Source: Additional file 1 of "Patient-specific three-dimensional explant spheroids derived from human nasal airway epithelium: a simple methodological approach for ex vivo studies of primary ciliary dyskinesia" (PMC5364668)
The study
The authors take nasal epithelial cells and cell sheets by brush biopsy from healthy people and from patients with primary ciliary dyskinesia (PCD), let them form spheroids in serum-free medium, and use high-speed video to examine ciliary beat pattern and frequency. Mucus that comes with the brush stays in the culture.

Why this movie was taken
It is an example of a spheroid from a healthy donor; other files show another healthy spheroid and one from a PCD patient. It is unlabelled, single-panel, greyscale transmitted light; the methods describe an interference contrast microscope at room temperature. For beat analysis, spheroids were held slightly flattened between slide and cover glass; whether this one was is not stated. Recorded at 83 frames per second; playback speed, total real time, scale, donor and days in culture are not given. The file contains many duplicate frames (598 frames).

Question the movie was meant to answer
What movement, if any, do a healthy spheroid and its cilia show, and where?

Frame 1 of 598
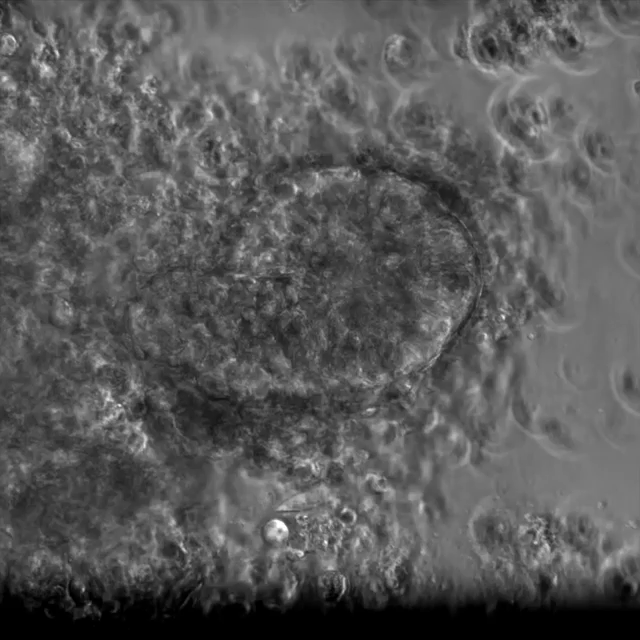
The subject is a ball of human nasal epithelium, formed when brushed-off cells and sheets reseal in suspension. Such epithelium normally combines multiciliated, mucus-secreting and basal cells. Each multiciliated cell carries a couple of hundred motile cilia, in which ATP-driven dynein arms slide microtubule doublets and bend the shaft. Neighbouring cilia beat slightly out of step, pushing fluid and mucus along; in PCD, inherited defects often leave this beat weak, stiff or absent. In other airway spheroids with outward-facing cilia, the beat can also turn the whole body. The movie therefore asks whether this healthy spheroid's cilia beat, where, and whether they move the spheroid or its surroundings. At room temperature, beating should be slower than in the body, and 83 frames per second should sample it well.

Here the epithelium has closed into an oval body with a smooth, sharply bounded edge on the side nearer the open medium, while its opposite end merges optically with a crowded mass of cells and probably retained mucus. Rounded single cells and clumps lie beyond it. Granular texture fills the oval, but I cannot tell surface cells from a lumen, nor resolve individual cilia. Which way the apical surfaces face, and whether anything beats, must come from motion in later frames.

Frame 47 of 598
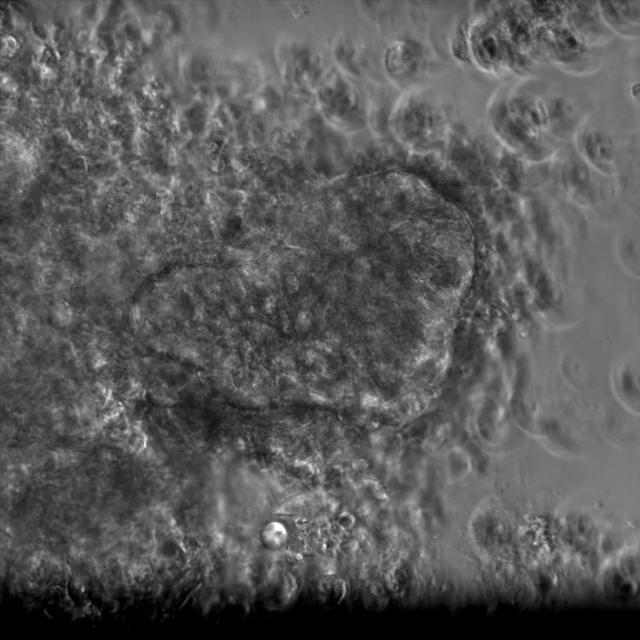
The spheroid is moving within its surroundings, probably rolling, so the focal plane now cuts through a different part of it. Its outline passes steadily from a rounded oval to a lobed bean shape: the upper flank sinks into a notch, and the narrower end gains a distinct border. The interior texture is replaced as well, while the more distant cells hardly move and stay equally sharp, which argues against stage drift, refocusing or bulk flow.

If the 46 frames are consecutive exposures at 83 per second, this took only about 0.55 s, too fast for epithelial remodelling. An uneven, fairly rigid body turning out of plane fits better, though some squeezing cannot be excluded. The likely drive is dynein-powered cilia facing outward and pushing on fluid, mucus or neighbouring cells; I cannot resolve the cilia themselves.

The earlier impression that one end merged with the cell mass needs correcting: the spheroid looks like a separate body in a pocket within it.

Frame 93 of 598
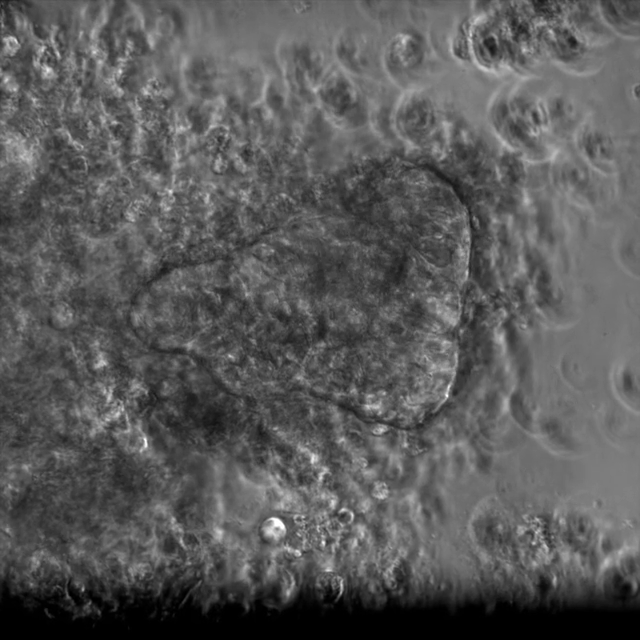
The spheroid keeps rolling, and the motion now looks like a turn mainly about its long axis. In the broad half, the tissue in focus slides steadily from the underside toward the upper flank, while the narrow half hardly slides. Both ends stay nearly in place as the section between them changes: the upper notch opens into a long slope, the underside draws in toward the narrow end, and the broad end becomes wedge-shaped. The change shows no reversal, which favours turning of a lumpy body over rhythmic squeezing.

A granule just outside the lower flank stays put while the border shifts beside it, and most loose cells move far less than the spheroid's tissue. Those beside the broad end follow it part of the way, about half as far, so the pocket is partly dragged but not carried round with it. The broad end now shows cell outlines set side by side against a smooth margin, as expected for a cohesive epithelial sheet. Coordinated beating of outward-facing cilia probably supplies the torque, but no individual cilium or beat cycle is resolved, so the drive remains inferred.

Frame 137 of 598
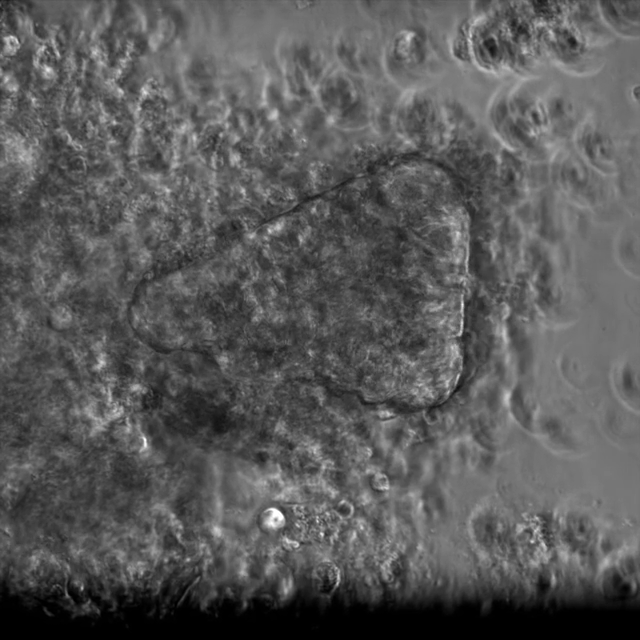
The spheroid continues to turn the same way, mainly about its long axis. The upper flank moves outward and sharpens into a nearly straight edge, the lower corner draws in, and the narrow tip hardly moves. The change is gradual and one-way, as expected for an uneven body rolling through focus rather than contracting.

The broad end now shows streaks running inward from its margin, probably the side borders of tall cells packed in a palisade. That fits columnar airway epithelium with apical surfaces facing out, where cilia could push on the surroundings, but neither cilia nor a beat is resolved.

The surroundings are not wholly passive: loose cells below shift slightly toward the spheroid while cells farther out stay fixed. Flow driven by cilia, or tugging through mucus, could do this. The granule by the lower flank, which I described as staying put, now moves inward with the border, so local material is partly coupled to the spheroid.

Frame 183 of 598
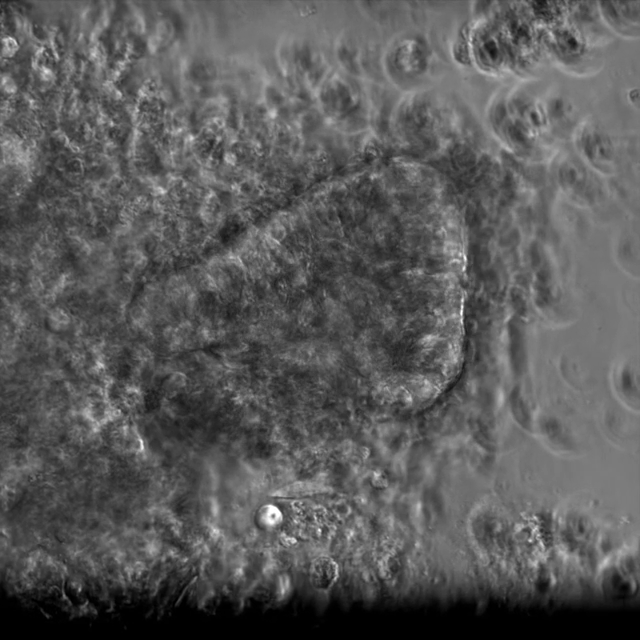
The spheroid keeps turning, and the focal plane now grazes its narrow half. The tip and underside, crisply bordered before, fade progressively into the surrounding mass, while the broad end keeps its place and sharp edge. Distant clumps stay equally sharp, so this is not a general refocus. Earlier I called it a turn mainly about the long axis; the fading tip suggests some tilt as well, though a sloping surface rolling into view could look similar.

As the upper flank bows slightly outward, short streaks appear at right angles to its margin, like those at the broad end. The columnar palisade therefore probably continues along much of the surface, as expected for one cohesive epithelium. Apical-out polarity, with cilia around much of the body, would fit, but no cilium or beat is resolved.

Loose cells below creep a little farther toward the spheroid, consistent with weak ciliary flow or a pull through mucus.

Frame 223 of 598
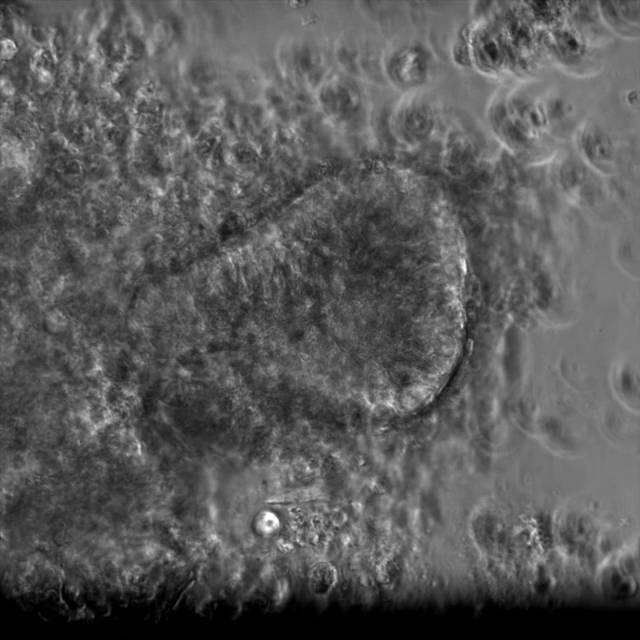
The spheroid keeps rolling, and the focal plane now cuts its broad end more nearly through the middle. The wedge rounds off, its lower border comes crisply into view, and a brighter rim of inward-running streaks forms around a darker core. This probably shows one layer of tall columnar cells side by side around much of the body. The core could be a fluid-filled lumen, basal cells or trapped material; these frames cannot say which, nor prove that the apical side faces out.

Loose cells just above and below the spheroid shift together in the same direction, mostly in the second half, while clumps farther out toward the open medium stay put. Those below therefore reverse and now move away, so my "pull toward the spheroid" needs correcting: a shared sway of soft, mucus-linked material fits better. Cilia-driven rolling could jostle it, but a passing flow is possible too. Neither cilia nor beat cycles are resolved.

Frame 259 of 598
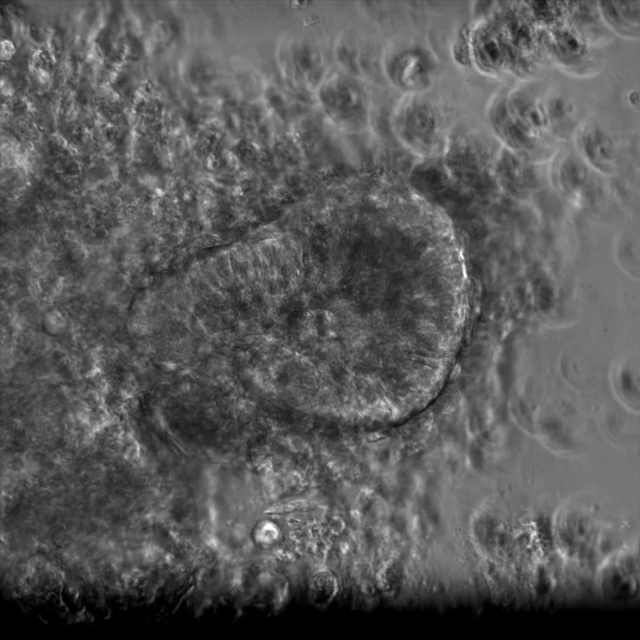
The spheroid keeps rolling, and the focal plane now cuts more cleanly through the epithelium. The lower border becomes continuous from the broad end toward the narrow half, and inward-running streaks sharpen along the upper flank and around the broad end, strengthening the reading of a columnar layer. The darker core gains contrast, and a dark spot beside it appears and then fades, probably structures at different depths passing through focus. The core could still be a lumen or packed cells.

A bright fleck at the broad end's rim barely moves while the interior texture changes, as expected near the pole of a long-axis turn. A small body just outside the rim slides toward the underside, and rounded bodies appear beside it. The tissue in focus slides the opposite way, toward the upper flank, so the roll is probably not dragging this body along directly. Its neighbours all shift toward the underside by a similar amount, which makes shared sway of mucus-linked material the simpler reading; ciliary transport cannot be excluded.

Loose cells below drift farther away, a clump farther out beside them follows weakly, and the cells nearer the open medium hold still. Cilia and individual beats are still unresolved.

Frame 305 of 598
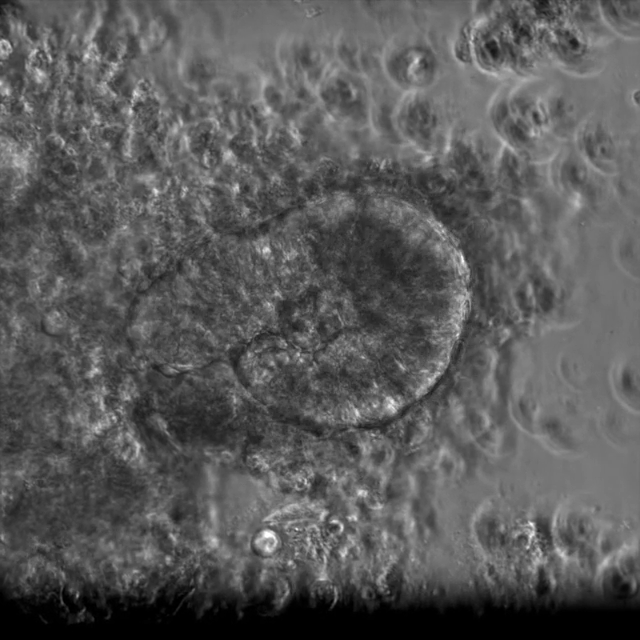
The turning spheroid now brings a deep fold into focus, showing that its epithelium is not a simple rounded shell. A thin oblique line appears first inside the underside. It then becomes the border of a rounded lip, with a cleft running from the narrow half toward the interior. Rounded bodies come into view at the cleft's inner end, perhaps shed cells or mucus-bound material, or the cells lining it. A brushed sheet that curled up and resealed could leave such a fold, though two lobes overlapping in depth could look similar. Over roughly 0.55 s, if exposures are consecutive, rotation fits better than new folding.

The upper flank sinks into a shallow notch, and the narrow half's underside regains its border. My "one layer around a core" is therefore too simple. The inner surface may partly be infolded outer surface, and whether it is ciliated remains unknown.

Loose cells below drift farther away while distant clumps stay put. No individual cilium or beat is resolved.

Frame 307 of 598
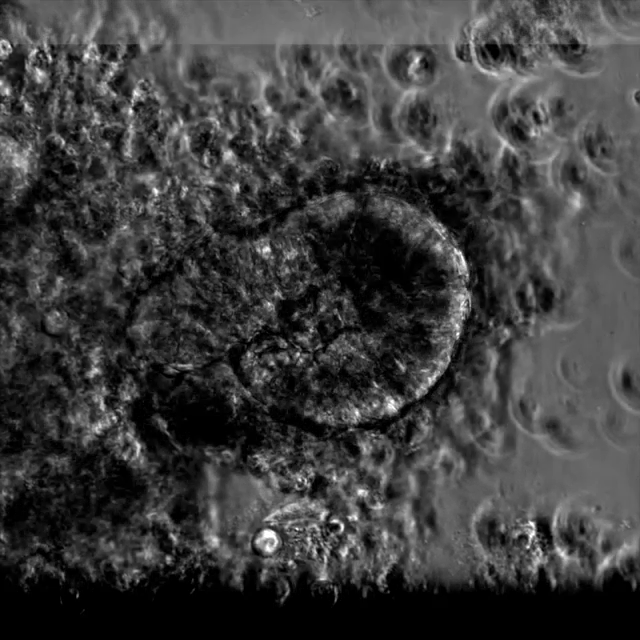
The spheroid does not visibly change its form here: its outline, the cleft, the rounded lip and the nearby loose cells all keep their places. This interval spans two exposures, roughly 24 ms if they are consecutive. At room temperature, healthy nasal cilia have been measured at about 12 beats per second, or some 80 ms per beat [PMC8305583], so even active cilia would complete only a fraction of a stroke, and the slow roll would move the body very little. The stillness therefore does not show that turning or beating has stopped.

The sudden darkening of the core and the surrounding cell mass is a contrast change in the recording, since its straight boundary cuts across cells and medium alike. It is not evidence of a lumen opening, fluid moving or cells dying. The streaked rim stands out more strongly against the core, but this adds no new evidence for columnar cells, and individual cilia remain unresolved.

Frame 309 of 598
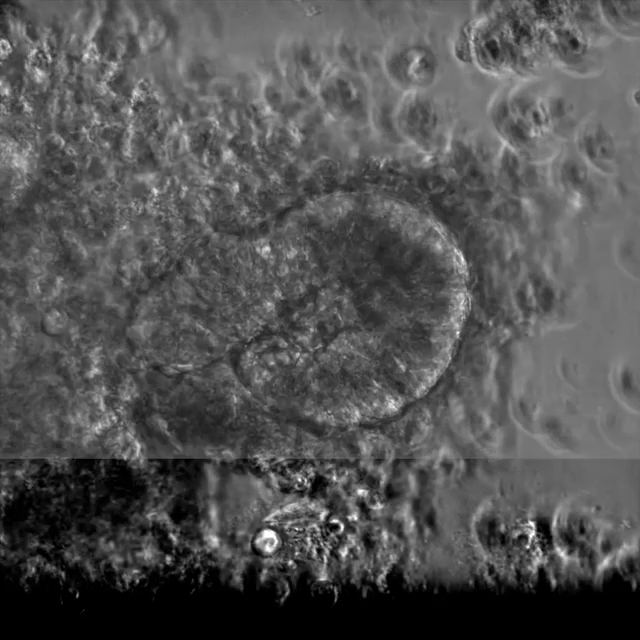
The spheroid again shows no measurable turn or change of form: its border, the cleft with its rounded lip, the rounded bodies at the cleft's inner end and the neighbouring loose cells all keep their places. With only two new exposures, about 24 ms if consecutive, a slow roll would hardly register and a cilium at room temperature would complete only part of a beat, so this is no evidence of a pause.

The core and surrounding cell mass regain their grey tones as a straight contrast boundary passes across cells and medium alike, supporting the earlier reading that the darkening was a recording effect. Faint texture is visible again in the core, so its blackness did not indicate an empty cavity. Packed cells or trapped material would fit, but cells above or below a fluid-filled lumen could give the same texture. Individual cilia remain unresolved.

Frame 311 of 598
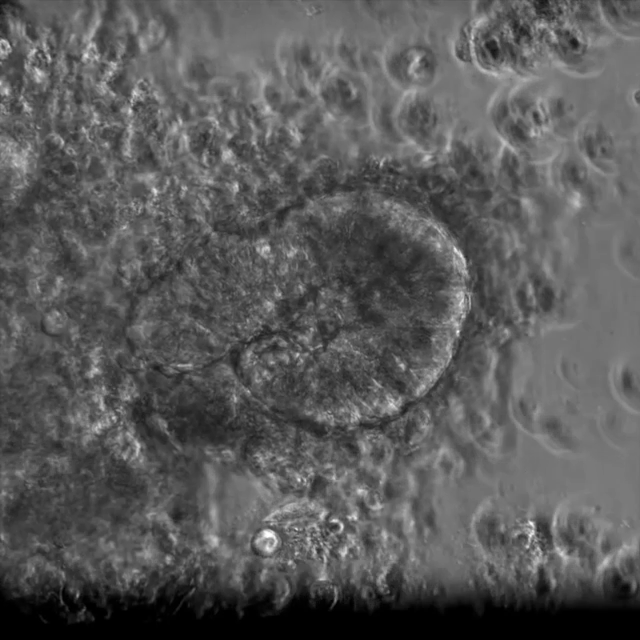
The spheroid shows no measurable turn or change of form: its border, the folded lip and cleft, and the streaked rim at the broad end all keep their places. The loose cells below it also hold position, including the bright rounded cell beside a clear gap in the mass. With only two new exposures, about 24 ms if consecutive, cilia at room temperature would complete only part of a beat and the slow roll would barely register, so this says nothing about whether either has paused.

The cell mass below regains its grey texture without any cell moving, so its earlier blackness was a recording effect, not dense material or dying cells. Small differences in the fine texture along the upper notch and the cleft are too slight to separate from image noise, and I would not read them as ciliary motion. Whether the cleft is ciliated, and what drives the roll, remain open.

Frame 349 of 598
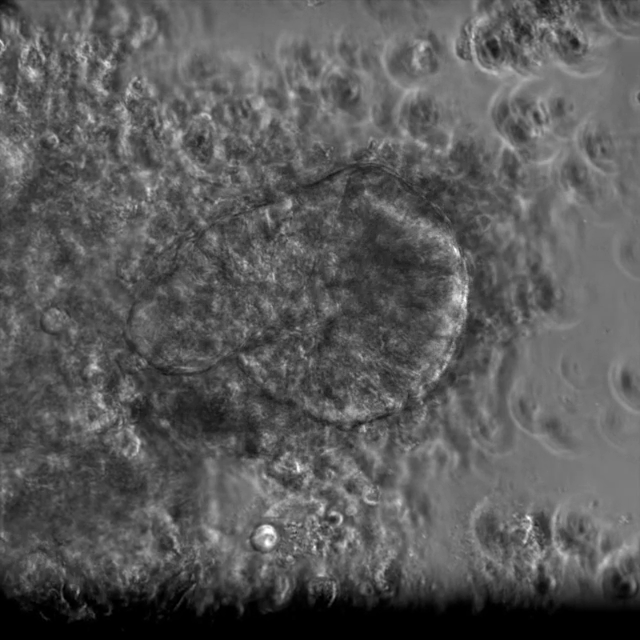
The spheroid keeps rolling, and its fold now passes out of the focal plane. The rounded lip loses its border step by step and the cleft fades to a faint line, while the upper notch fills and swells into a shoulder. The narrow end's rim sharpens at the same time. One side losing its fold as the other bulges, in roughly 0.45 s if exposures are consecutive, fits a lumpy, cohesive epithelium turning rather than a fold opening. It also suggests the fold is limited to part of the circumference.

Along the new shoulder, a thin outer line lies separate from the bright, streaked rim. The space between could hold a ciliary or mucus layer, but a bulge at another depth would look the same.

The bright rounded cell below creeps back toward the spheroid, and a clump farther out beside it moves the same way about as far, reversing their recent drift. The crowded mass beyond the narrow half shifts away from the spheroid, while cells nearer the open medium stay fixed. The sway of soft, mucus-linked material is therefore wider than the immediate neighbours. Outward-facing cilia remain the likely drive, but no beat is resolved.

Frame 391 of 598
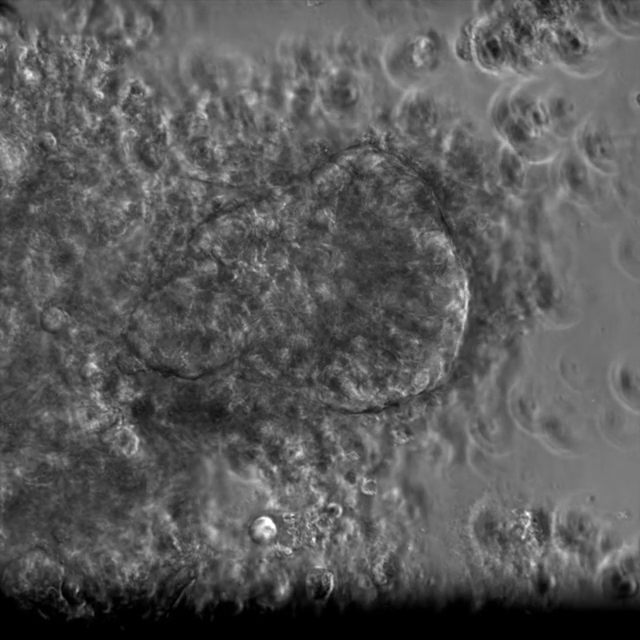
The spheroid keeps rolling, carrying the shoulder on its upper flank farther outward while the opposite underside of the broad end draws inward. These changes proceed together and without reversal over about 0.5 s, if exposures are consecutive, as expected for an uneven, cohesive epithelium turning rather than contracting. A notch now separates the shoulder from the narrow half, the last of the folded lip fades, and the narrow tip loses sharpness.

Granular tissue comes into focus in much of the space beneath the shoulder's outer line. That weakens my suggestion of a ciliary or mucus layer there; the line is more likely the epithelial border of a bulge that lay at another depth.

The bright rounded cell and its neighbours below shift farther toward the spheroid. A clump farther out beside them follows by about half as much, and a loose cell above moves slightly the same way, while clumps near the open medium stay fixed. Displacement that weakens with distance again fits sway of mucus-linked material. Outward-facing cilia remain the probable motor, but no beat is resolved.

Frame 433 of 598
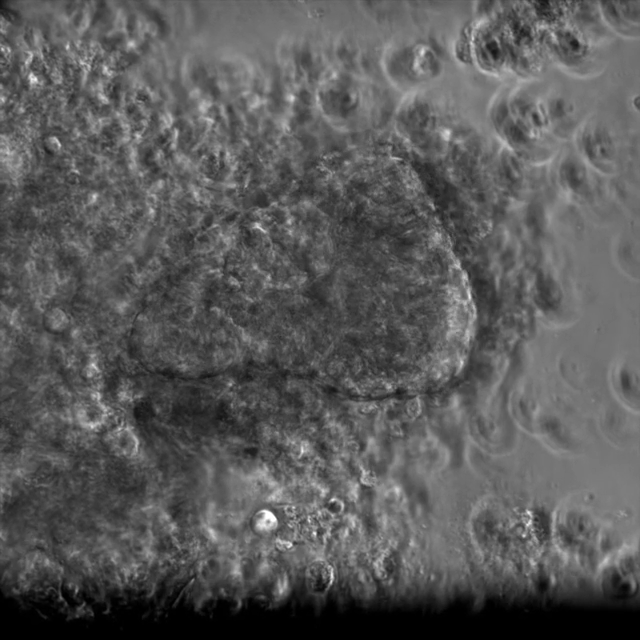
The spheroid keeps rolling, and the focal plane now leaves the shoulder's edge and begins to graze its surface. The shoulder's crisp outer line breaks up while the flank facing the open medium straightens into a finely beaded margin. A curved line appears inside the shoulder and then fades, more like a passing cell boundary or shallow fold than a new one. On the underside, the border becomes continuous from the narrow half to the broad end, which draws further inward. All this takes about 0.5 s if exposures are consecutive, fitting rotation of a cohesive epithelium better than remodelling.

The beaded margin could be the apical faces of neighbouring cells, perhaps with cilia, but no shaft or beat is resolved.

The bright rounded cell and its neighbours below creep closer, a loose cell above moves toward the spheroid by a similar amount, and the crowded mass beyond the narrow half starts to shift toward it too. That convergence weakens my simple shared sway; neighbours filling space as the uneven body turns, ciliary flow or mucus tugging from several sides could contribute.

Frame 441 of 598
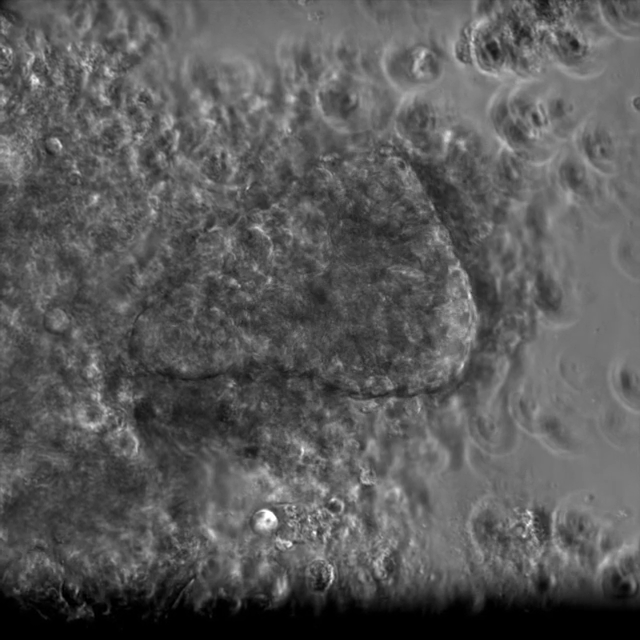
The spheroid keeps rolling, and internal structure passes through focus faster than its outline changes, as expected for a roughly rounded section turning about its long axis. In the broad half a small spindle-shaped body emerges and sharpens, while the dark triangular spot nearer the centre loses its shape. In the narrower half a curved line gradually strengthens into an arc. These could be cell borders, a shallow fold or a trapped cell; appearing in place and persisting fits entry into the focal plane better than anything newly formed.

The bright, streaked rim at the broad end stays put, and the rounded body beneath it loses definition. Loose cells below barely move, so the earlier convergence is not clearly continuing.

If the eight exposures are consecutive, this took about 0.1 s, roughly one ciliary beat at room temperature. The steady change therefore says nothing about beat rate. Outward-facing cilia remain the likely motor, but none is resolved.

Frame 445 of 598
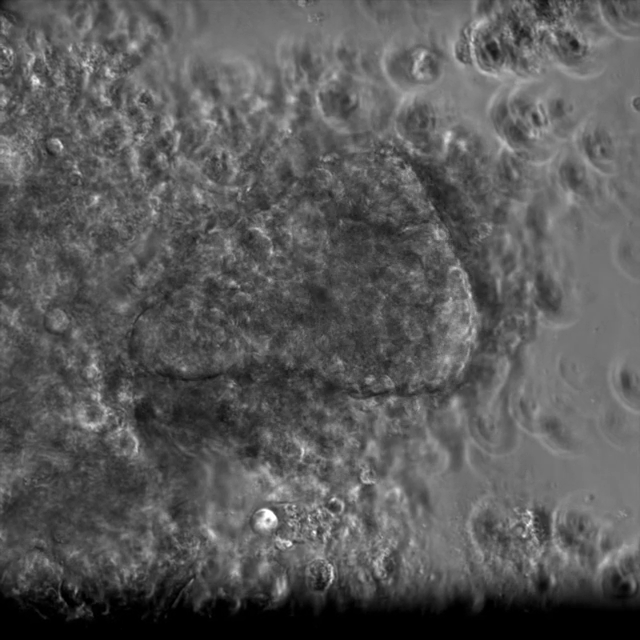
The spheroid keeps rolling, and even over four new exposures, about 50 ms if they are consecutive, its internal structure changes while its outline barely does. In the broad half the spindle-shaped body that had just sharpened fades, and a thin line comes into view nearer the upper flank, running toward its edge. I said the spindle persisted, but its quick loss fits a thin structure, perhaps a cell border or trapped cell, passing through focus. The arc in the narrower half also softens, and a small rounded outline grows clearer at the broad end's rim, possibly the outer face of one epithelial cell.

The loose cells below, including the bright rounded one, hold still; the brief paling across them is a recording effect. This is probably less than one ciliary beat at room temperature, so their stillness cannot show that flow or mucus tugging has stopped. No cilium is resolved, and ciliary drive remains an inference.

